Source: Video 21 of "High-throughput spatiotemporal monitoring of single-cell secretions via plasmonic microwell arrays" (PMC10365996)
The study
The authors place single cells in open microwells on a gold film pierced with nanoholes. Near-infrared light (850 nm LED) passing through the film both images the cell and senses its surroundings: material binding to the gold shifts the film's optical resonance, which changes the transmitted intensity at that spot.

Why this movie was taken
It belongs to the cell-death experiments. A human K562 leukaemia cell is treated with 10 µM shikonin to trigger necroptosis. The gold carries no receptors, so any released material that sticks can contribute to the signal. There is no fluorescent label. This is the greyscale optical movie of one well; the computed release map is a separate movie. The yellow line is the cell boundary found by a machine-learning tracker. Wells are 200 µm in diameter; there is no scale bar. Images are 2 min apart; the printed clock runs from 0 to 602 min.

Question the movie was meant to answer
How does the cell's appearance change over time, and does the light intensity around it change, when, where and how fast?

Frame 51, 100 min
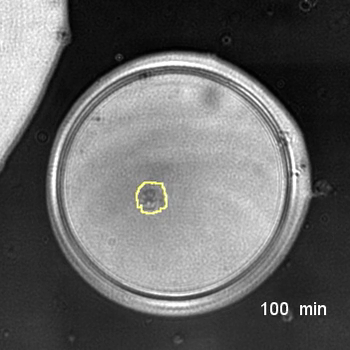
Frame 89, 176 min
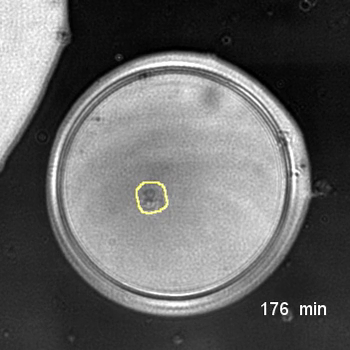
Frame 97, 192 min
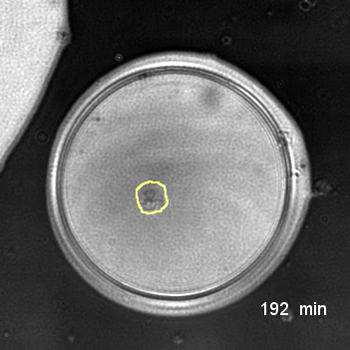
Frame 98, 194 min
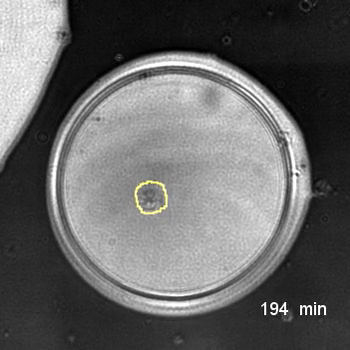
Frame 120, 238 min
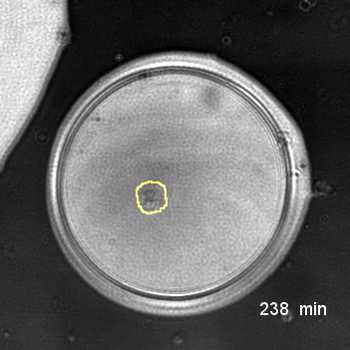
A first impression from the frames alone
The slow release runs at a nearly constant rate for about 9 h and shows no sign of exhausting its source. Seen, from the notes' values: nearby darkening relative to gold across the well is about 24% at 100 min, 29% at 400 min and 32% at 602 min, close to 1% per hour throughout. Known: a finite soluble pool leaking from a permeabilised shell should decay towards a plateau, and a binding surface that fills should also slow. Inference: supply may be limited by something steady, such as digestion of insoluble residue, unbinding of chromatin proteins, or slow escape of large complexes. Slow spreading of already adsorbed protein, or drift that differs across the well, remains possible. The companion well that stayed nearly flat argues against a general drift.

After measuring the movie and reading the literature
Slow release after necroptosis slows, not constant
In the one cell that shows it, the sensor around a burst leukaemia cell keeps darkening for more than nine hours, but the rate falls once shared optical steps are removed, so the near-constant look does not show an undiminished source.

The tests that would decide this, a cell-free well, gold pre-coated with lysate, and inhibitors, cannot be run on the files. What follows rests on one cell, and no other opened optical movie (0 of 2) repeats the constant rate.

When this K562 cell bursts at 22 min the gold around it darkens within one or two frames, then keeps darkening slowly. The levels quoted by the reader are right: relative to gold across the well, near gold is 22.8% darker at 100 min, 28.8% at 400 and 31.3% at 594. The near ring also runs at a flat 0.8% per hour from 260 to 560 min. But it ran faster before, at 1.1% per hour to 150 min, and three shared steps lie between.

Fitting the steps, the rate declines with either reference: near the corpse from about 1.05 to 0.65-0.76% per hour between 1 and 10 h, and summed over the well by a factor of two to four. A decay with a time constant of about 15 h beats a line strongly with far gold as reference and modestly with the neighbouring well. Some measurements go the other way. After 260 min a line is as good with the neighbour reference; window slopes with that reference do not fall late; and on a log scale the preference nearly vanishes. So slowing is likely, not proven, and a straight stretch shorter than the time constant cannot show an undiminished source.

The steps near 156, 192 and 236 min matter more. Each changes contrast by 1.4-1.9 points, and one is reversed, which release would not do. Their pattern alone explains 66-73% of the slow map up to 420 min. I first inferred that coated gold responds differently to any optical change. The burst-only well does not bear that out: brightness changes of similar size there leave no such pattern. The cause of the steps is unknown. That well also creeps up by 0.36% per hour, while the apoptotic well is flat.

What is seen is a slow, probably decelerating darkening near one corpse. That it is released material, and what limits it, is untested; digestion, chromatin unbinding, cytokine synthesis and rearranging protein cannot be separated.

The source paper reports gradual release of around 7 h and plots it for this cell in Fig. 5f, bending towards a plateau. Its rates are linear fits stopped at 80% of maximum. Supplementary Fig. 12 has no kinetics. Sustained release of HMGB1 from single necroptotic cells is known. The finding is a re-reading of a published curve, and its claim of no exhaustion is not supported.

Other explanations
1. Truly steady supply, about 8%. For: near ring flat for 260-560 min; with the neighbour reference no late fall. Against: higher early rate, declining step-corrected fits, authors' curve bends. A 5.7 h line cannot exclude a decay of 15 h.
2. Optical change acting differently on coated gold (spectral, thermal, focus) as the main cause, about 20%. For: step templates explain most of the slow pattern to 420 min; sharpness falls about 10%. Against: in V19, on gold coated as strongly, brightness changes of -2.6% and +1.6% gave no burst-shaped pattern (r 0.06, 0.01) and only -0.3 and +0.1% contrast. In V21, contrast does not follow brightness at lag 5 (slope 0.00; lag 10 -0.16). V19's events need not have the same cause.
3. Spreading or rearrangement of adsorbed protein, about 12%. For: 420-600 min map follows the burst (R2 0.63). Against: 40-150 min map does not (R2 0.25).
Cytokine synthesis (authors' suggestion), digestion and chromatin unbinding are possible sources within the release reading; none is tested.

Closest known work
Nearest, PMC10365996 (opened; source): same cell and signal in Fig. 5f; it shows a curve bending to a plateau, so nothing is left as new for a constant rate. 
PMC6203740 (opened, passages): single necroptotic cells release HMGB1-mCherry in burst (about 7 min) or sustained mode (about 109 min) with nuclear HMGB1 retained. Same: two modes. Differs: one labelled protein, shorter, other cells and stimulus. 
PMC6551708 (opened, passages): review of it; CHMP4B needed for sustained mode. 
PMC4649531 (search listing only): nucleosome and DAMP release in caspase-dependent necrosis. 
Source references 57 and 58 were not found by search and not read. 
Left as new: only that shared steps resemble the slow pattern, a technical point.

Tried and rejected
Not possible here: cell-free well of this chip (only a corner of the neighbour, which may hold a cell), lysate-coated gold, inhibitors. Stage drift rejected (0.1 px or less). Simple lamp dimming rejected as source of contrast over short times. Burst-scaled copy rejected for 40-150 min, not for 420-600. Added on recheck: the steps as a general response of coated gold to brightness change; V19 does not show it, so my earlier inference is narrowed. My earlier statement that the whole-well late slowing depends on reference holds for window slopes (neighbour 0.26 then 0.30) but not for step-corrected fits; quadratic fits impose smooth change. Stretched exponential: no useful gain. V22 sum is clipped at 9000 and not used. First fit script failed and was rerun.

